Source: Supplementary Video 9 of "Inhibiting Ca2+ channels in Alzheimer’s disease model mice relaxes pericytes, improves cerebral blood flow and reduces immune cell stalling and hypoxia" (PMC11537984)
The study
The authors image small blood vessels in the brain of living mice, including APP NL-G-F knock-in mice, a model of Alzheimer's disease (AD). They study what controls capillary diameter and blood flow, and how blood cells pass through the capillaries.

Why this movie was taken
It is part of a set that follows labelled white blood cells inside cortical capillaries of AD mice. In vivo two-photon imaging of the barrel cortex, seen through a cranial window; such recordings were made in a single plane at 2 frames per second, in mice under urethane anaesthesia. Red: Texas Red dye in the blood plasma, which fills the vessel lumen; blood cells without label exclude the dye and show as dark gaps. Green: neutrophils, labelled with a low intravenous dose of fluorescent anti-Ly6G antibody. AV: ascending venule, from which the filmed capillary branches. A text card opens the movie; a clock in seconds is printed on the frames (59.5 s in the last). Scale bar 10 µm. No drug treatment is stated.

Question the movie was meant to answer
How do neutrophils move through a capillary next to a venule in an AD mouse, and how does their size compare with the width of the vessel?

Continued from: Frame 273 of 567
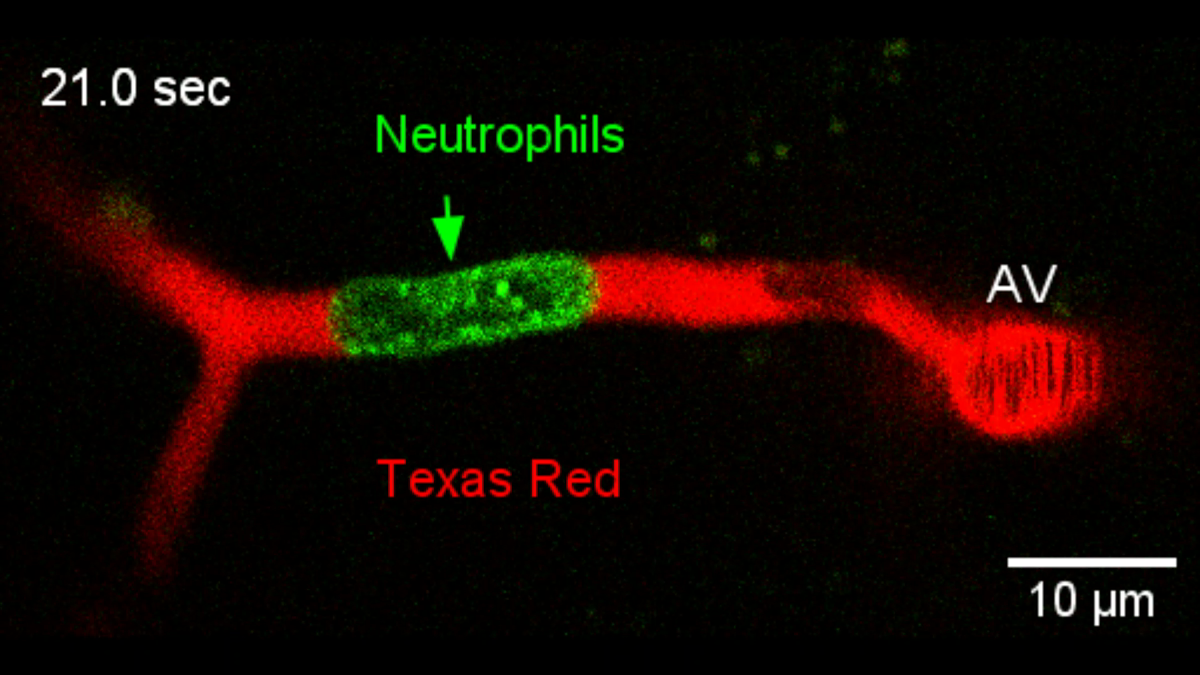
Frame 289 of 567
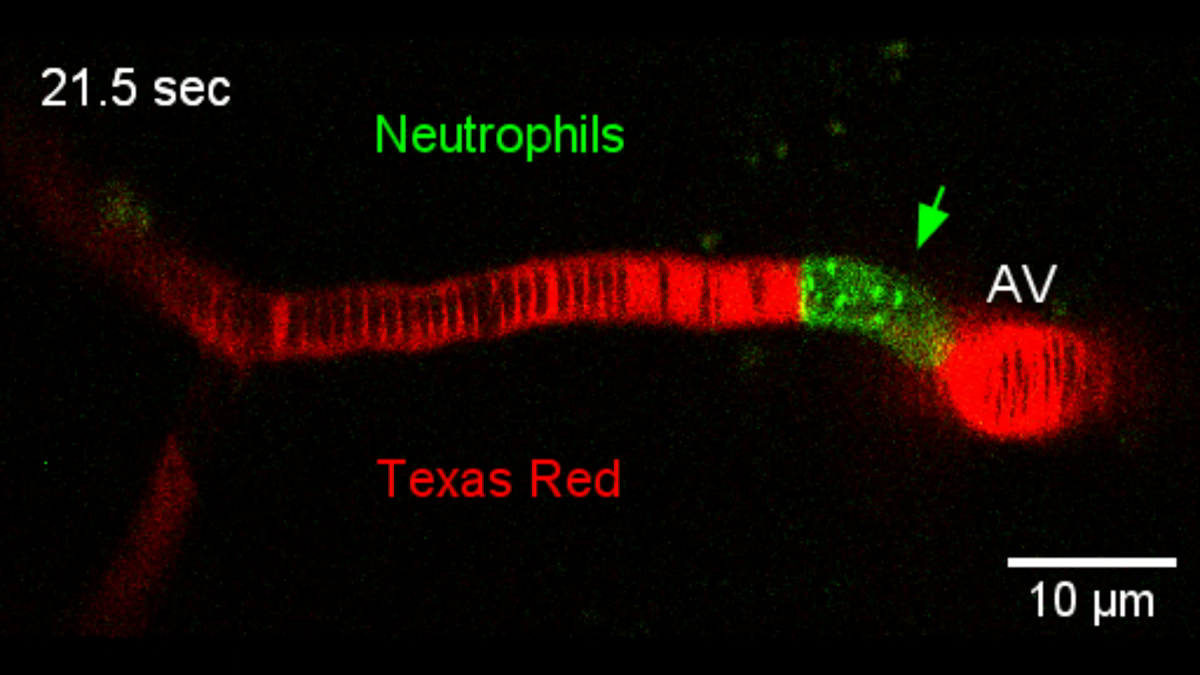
The neutrophil has shot through the rest of the capillary to the venule mouth, where its front tapers into the narrow, curved outlet. If it is the same cell, its front gained about 21 µm in half a second, against about 4 µm before. The probable red cell ahead is gone, probably discharged into the venule.

The upstream branch now sends a fast stream behind it: fine, dense bars return at the fork and coarsen to longer plasma stretches toward the neutrophil. Flow that brisk cannot coexist with a slow, complete plug, so the speed changed while the image was being built. The brief slowing at 9.5–10.0 s suggested that the scan runs from the venule toward the fork; on that reading the neutrophil was recorded first, at the outlet, and then slipped free while the blood behind it rebounded. The reverse order, a fast arrival followed by wedging, is less likely.

Its apparent 10 µm length and sharply cut rear are then probably scan effects, a cell leaving as it was recorded, not real shortening. The side branch is dark near the fork, with the slanted plasma edges of moving cells.

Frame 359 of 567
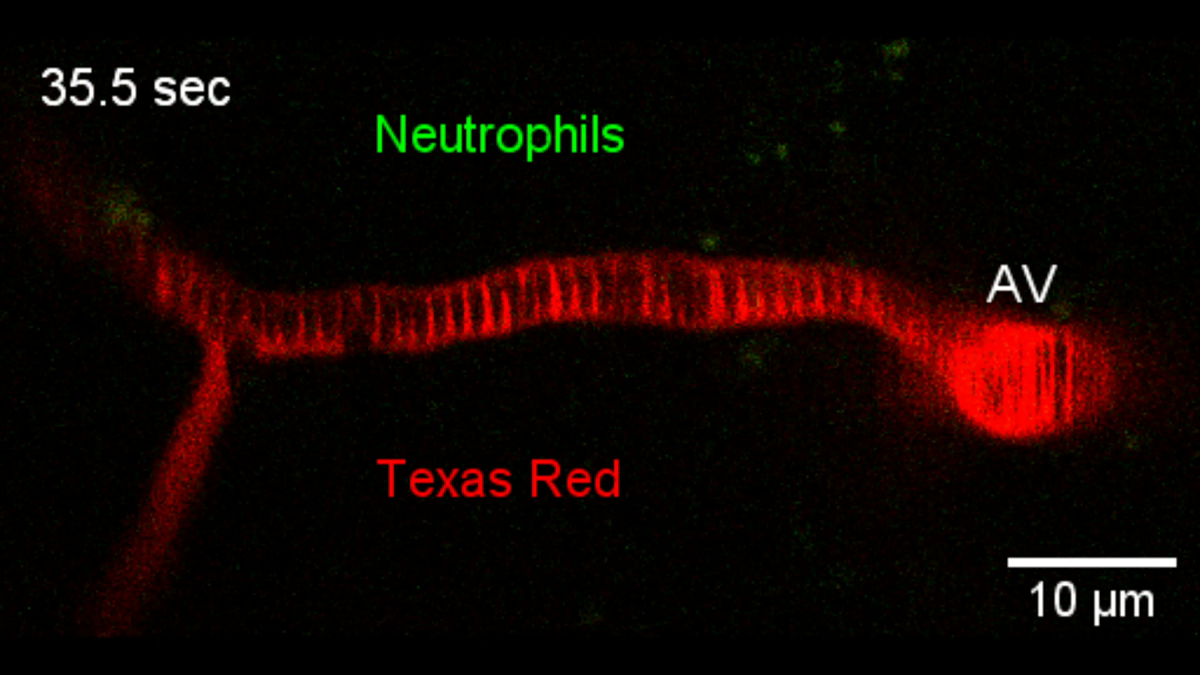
The neutrophil has left the capillary, and brisk flow is restored. By 22.0 s no Ly6G-labelled cell remains in the segment or at the outlet, so it probably passed into the venule, although its exit is not seen. The movie pauses at 21.5 s, so the cell's longer presence on screen there is not a stall; it was gone within half a second. This fits the reading that it was already slipping free at 21.5 s.

From 22.0 to 35.5 s, dense, changing bars fill the capillary up to its outlet, as before the neutrophil arrived, and the side branch again alternates between plasma and slanted gaps. The lumen is about 4 µm wide where the cell sat, so it left no obvious lasting narrowing or widening. This favours a temporary mechanical plug over a sustained constriction, without excluding brief adhesion. So far the neutrophil has made one slow, jerky transit of a few seconds, not a prolonged stall.

The patch over the upstream branch persists, again favouring autofluorescence.

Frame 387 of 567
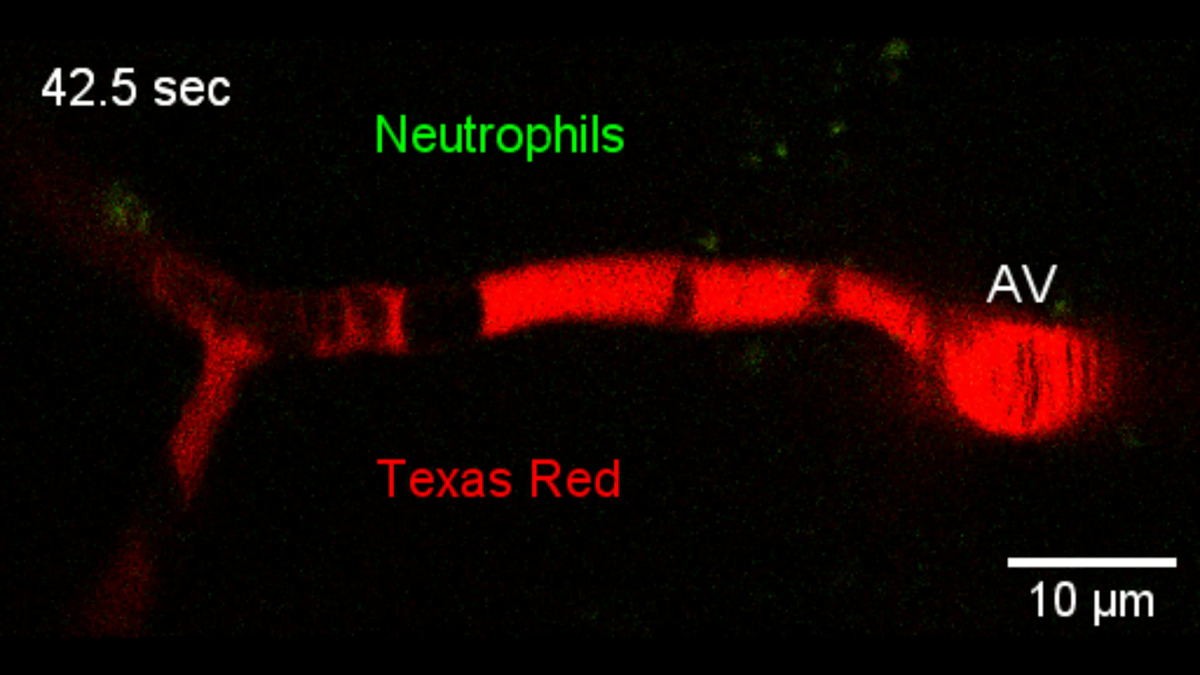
Flow through the capillary has slowed abruptly again, this time with no Ly6G-labelled neutrophil in view. Until 42.0 s dense bars, changing at each image, show blood still running briskly into the venule; by 42.5 s the downstream half holds long plasma stretches broken by two gaps only 1.2–1.5 µm long, probably single red cells, slowed but still moving. The venule keeps its fine bars, so the slowing is again local.

A dark gap about 5 µm long follows the plasma. It fills the lumen and excludes Texas Red as fully as the first neutrophil did, but carries no Ly6G signal, so it could be another white cell type, an unlabelled neutrophil or tightly packed red cells. Behind it, dense cells and finer bars run back to the fork, much as red cells trailed the neutrophil at 21.5 s. If the scan runs from venule to fork, flow had therefore largely recovered within this image. A slow unlabelled cell, with red cells queued behind it, is probably the simplest cause; a drop in driving pressure or a labelled neutrophil upstream, outside the imaged plane, remains possible.

The plasma column shows no sign of constriction here.

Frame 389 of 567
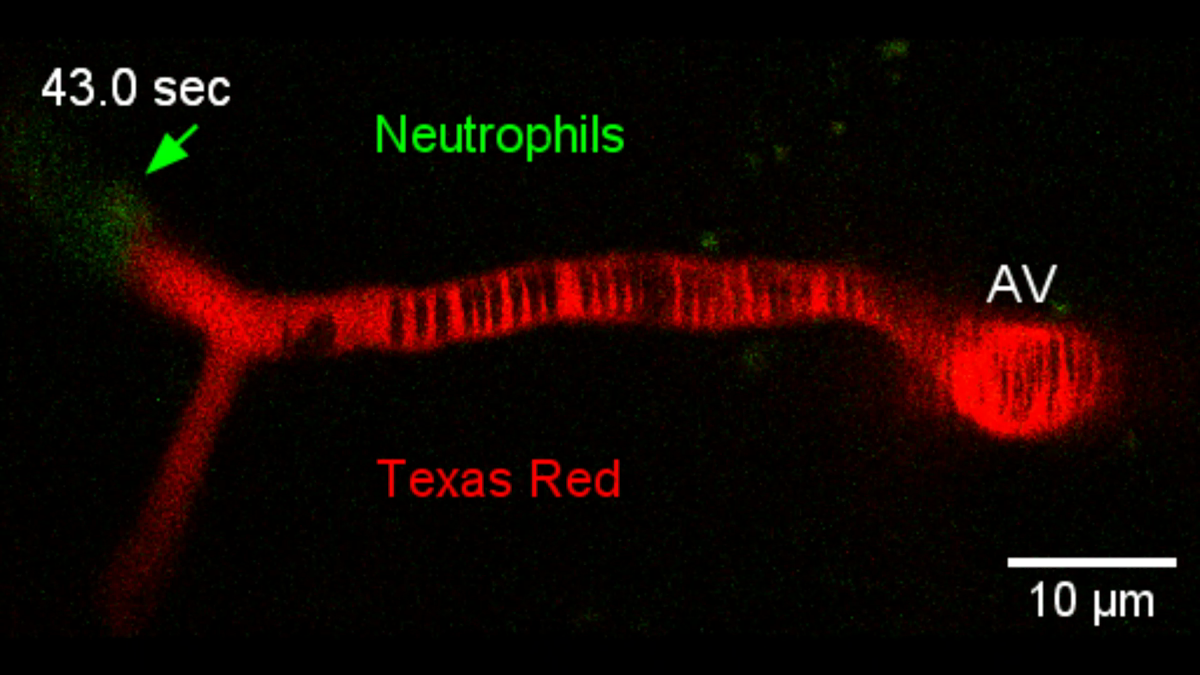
A Ly6G-labelled neutrophil has arrived in the upstream branch. It is probably a second cell, since the first appeared to leave into the venule. Its front lies about 7–8 µm short of the fork, close to where the first was seen at 17.5 s, so neutrophils can repeatedly enter by this route. Gap-free plasma directly ahead suggests that it is holding red cells back; its blurred signal cannot give a reliable width.

Fine, closely spaced bars in the downstream part indicate brisk flow, while near the fork a gap 2–3 µm wide, probably a slowed red cell, lies along one wall in plasma. Speed therefore changed within this scan. If the image is built from the venule toward the fork, blood was still fast at its start and slowed as the neutrophil came up, so the dip at 42.5 s had recovered in between and its link to this cell is uncertain. The side branch carries gap-free plasma, which probably feeds the fork. One image shows arrival, not yet a stall.

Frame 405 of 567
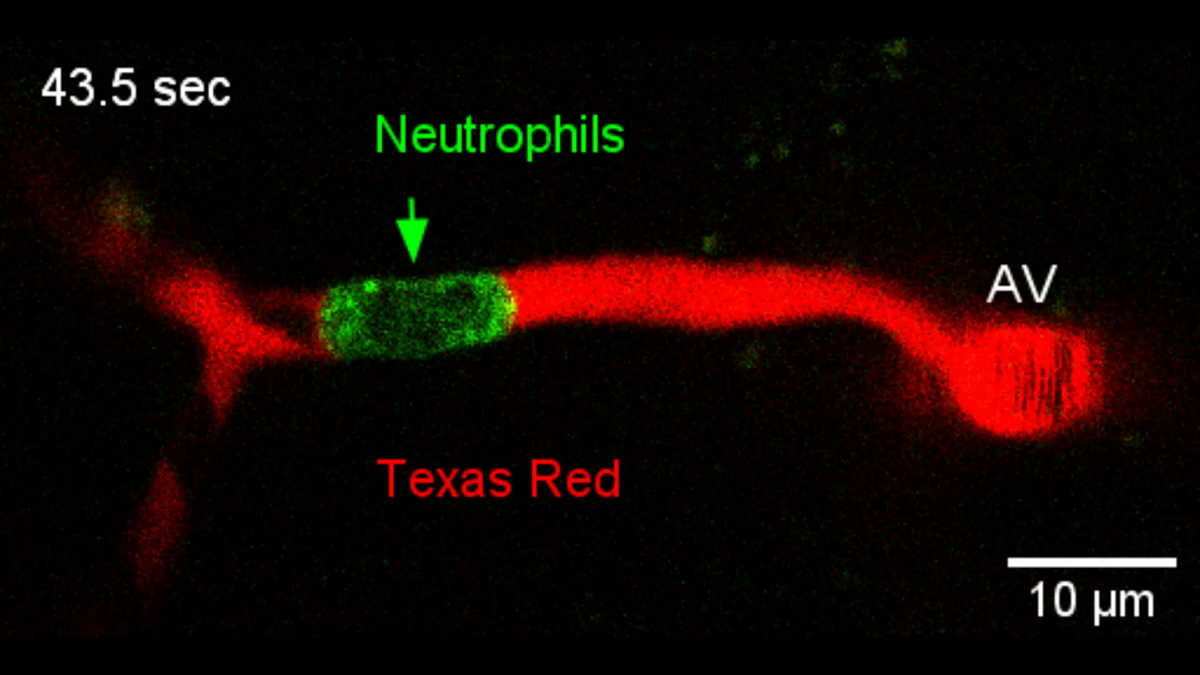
The second neutrophil has squeezed past the fork and now fills the capillary, so it has arrived but not stalled. Its front advanced about 24 µm in 0.5 s, roughly 50 µm/s: slow for capillary blood, but faster than the first cell's entry. The cell is elongated to about 12 µm long and 4.4 µm wide at half its peak signal, against about 3.3 µm for the lumen filled with plasma. Again it probably compresses the glycocalyx, stretches the wall, or both. Ly6G, a surface protein, outlines the membrane around a dimmer interior.

Gap-free plasma runs from its front to the venule, so the earlier red cells have probably been discharged. Their replacements were probably held behind the neutrophil, while the side branch, which carried gap-free plasma at 43.0 s, may have supplied cell-free fluid. A broad gap directly behind the neutrophil is probably a red cell following it; another in the side branch has the slanted edges of a cell still moving, probably toward the fork. The venule keeps its fine bars, so any slowing remains local.

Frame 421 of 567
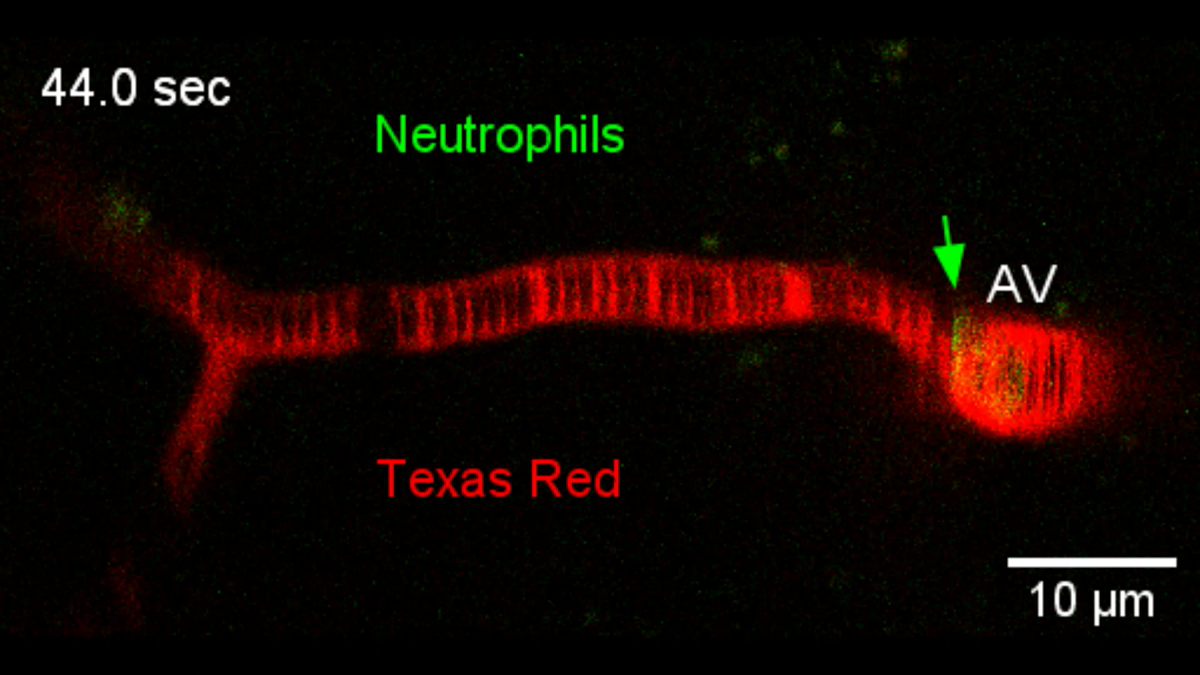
The second neutrophil has crossed the rest of the capillary and reached the venule, and brisk flow has returned behind it. In half a second it covered at least 30 µm (60 µm/s or more), and it took about 1 s to get from just short of the fork to the outlet, against about 4 s for the first cell. Its Ly6G signal now overlaps Texas Red, so it probably no longer fills the lumen and plasma surrounds it. Its sharp rear edge may be scan distortion, so its shape there is unreliable.

Closely spaced dark bars with only thin plasma streaks fill the capillary, probably a cell-rich train of red cells that had queued behind the neutrophil. The lumen where it sat is again about 4 µm wide, so any stretch or glycocalyx compression was brief.

This repeats the first cell's exit, favouring flow rebound over wedging at 21.5 s. A short-lived mechanical plug fits better than firm adhesion.

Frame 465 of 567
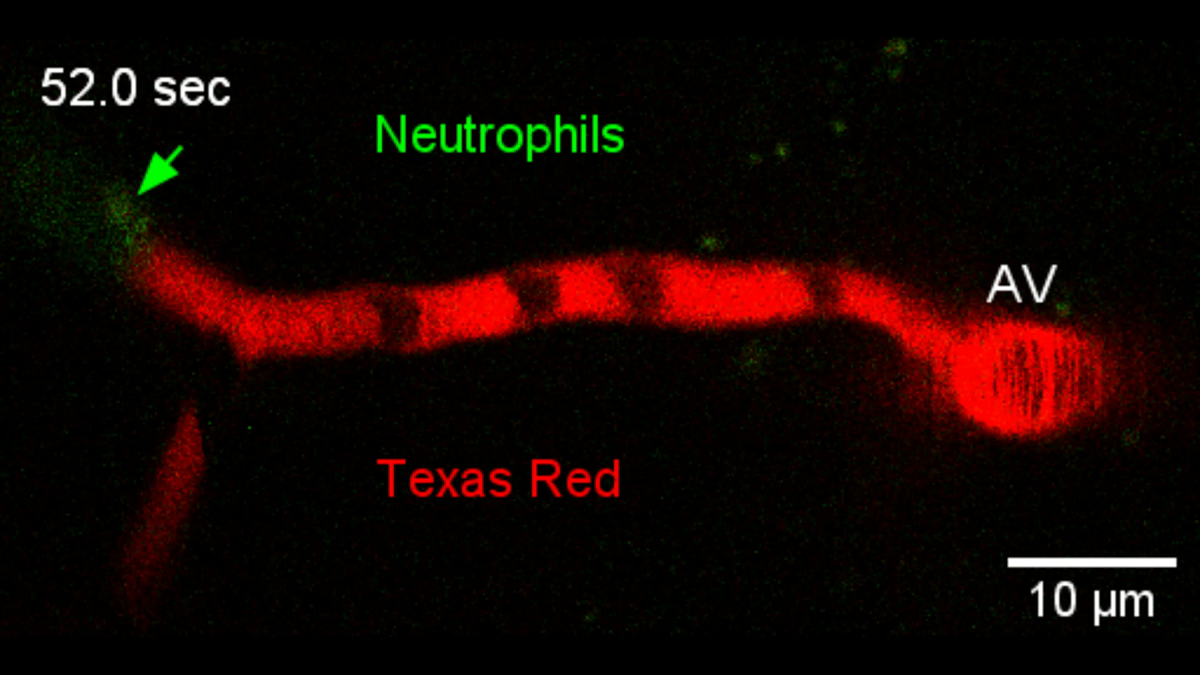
A neutrophil, probably the third, has reached the upstream branch, and blood in the capillary ahead has slowed sharply. The second cell had left the field by 44.5 s, probably into the venule, and dense, changing bars show brisk flow until 50.5 s. At 51.0 s gap-free plasma already fills the upstream branch and the fork while fast bars remain downstream, so the slowing was probably starting; no image is shown for 51.5 s. By 52.0 s the whole segment holds long plasma stretches and four separate gaps about 2–3.5 µm long, probably single red cells, slowed but still moving, since a stopped one should be longer. The venule keeps its fine bars, so the slowing is again local.

The neutrophil's front lies 7–8 µm short of the fork, close to where both earlier cells were first seen. About 15 µm of gap-free plasma ahead of it suggests that it holds red cells back. The lumen there stays about as wide as before, so resistance from the cell explains the slowing better than constriction of this segment; the branch around the blurred neutrophil cannot be judged.

The side branch is dark at its mouth, with slanted edges, so cells are probably still moving there toward the fork. One image cannot establish a stall.

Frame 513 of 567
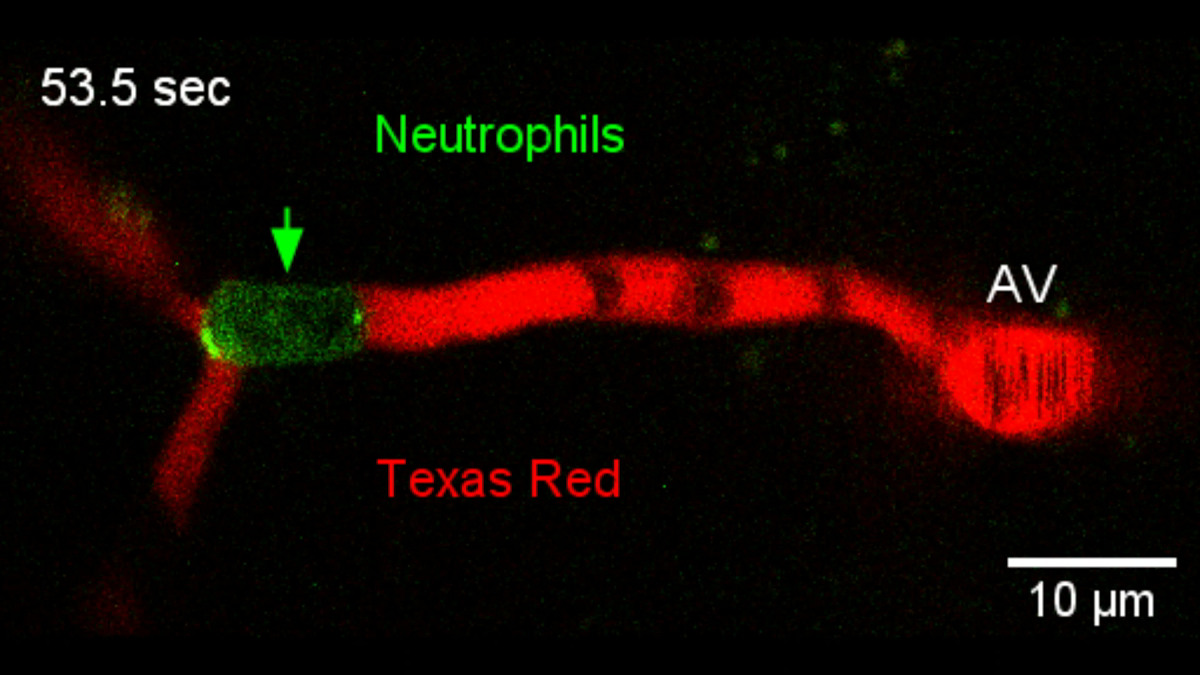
The third neutrophil creeps toward the fork, then slips through it and fills the start of the capillary. Its front gains only about 1–2 µm between 52.0 and 53.0 s, then about 12 µm in the next half second, so passage is again jerky, perhaps because its body must deform at the narrow entrance.

During the creep, the capillary ahead holds more gaps, probably red cells, rising from four to about six in changed positions. They are mostly 1.5–3.5 µm long, so still moving. The nearly stationary neutrophil cannot have supplied them, so the side branch probably feeds the fork; slanted gaps there at 52.5 and 53.0 s show its cells moving, as they did in brisk flow. A neutrophil in one branch therefore slows the shared capillary without closing it.

At 53.5 s about 13 µm of gap-free plasma lies ahead, as expected if the neutrophil now blocks both inputs. It is about 9.5 µm long and 4.6 µm wide at half its peak signal, against 3.2–3.4 µm for the plasma column on the same measure, again implying glycocalyx compression, wall stretch or both. Plasma fills both branches near its rear.

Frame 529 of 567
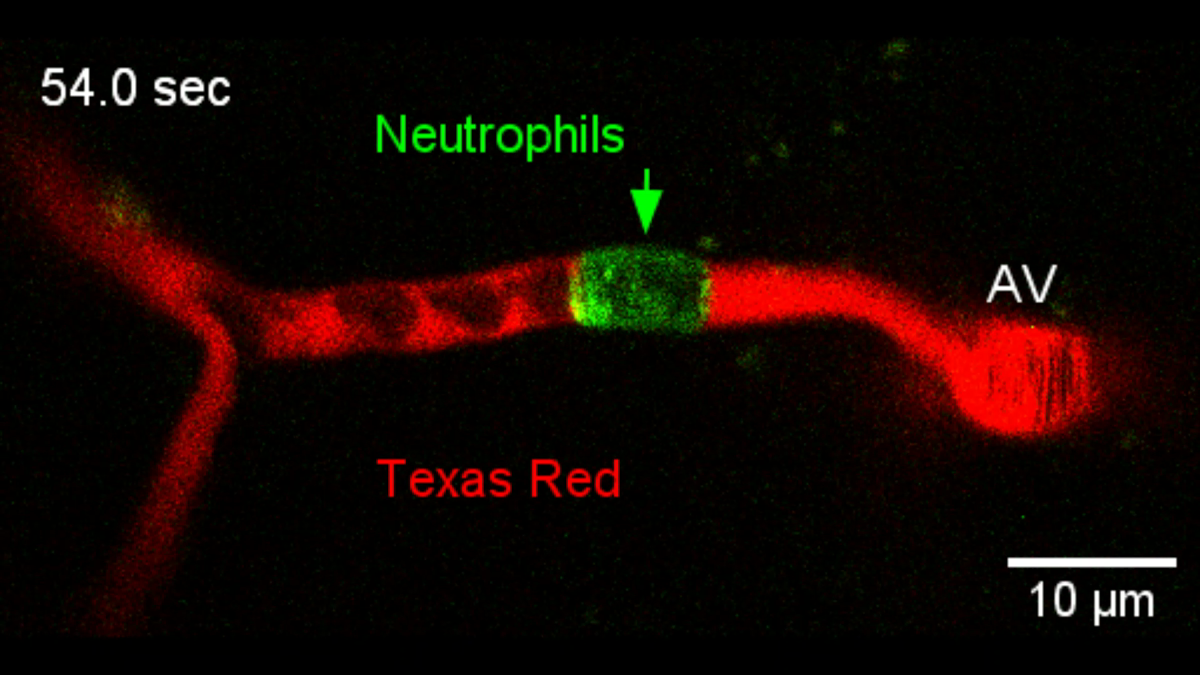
The third neutrophil is now sliding quickly along the capillary, pushing the blood ahead of it into the venule. Its front advanced about 21 µm in half a second (roughly 40 µm/s), slower than the second cell and still well below normal capillary flow. Plasma without gaps now runs from its front to the outlet, and the three gaps that lay ahead, probably red cells, have left the segment. The nearest began about 14 µm ahead of the neutrophil and would have reached the outlet by keeping that lead, so this fits the piston reading, although it shows only that the column moved at least as far as the cell.

Behind it, two rounded gaps about 4 µm long and a dimmer one at its rear are probably red cells following at a similar pace, since faster cells would be narrowed into bars.

The neutrophil looks about 1 µm shorter than before, which its faster motion against the scan could explain. It remains about 4.6 µm wide, against roughly 3.5 µm for the plasma-filled lumen on the same measure, which looks no wider after it passes. Ly6G signal is strongest at its rear, perhaps from gathered membrane or clustered antibody. Its fast slide argues against firm adhesion here.

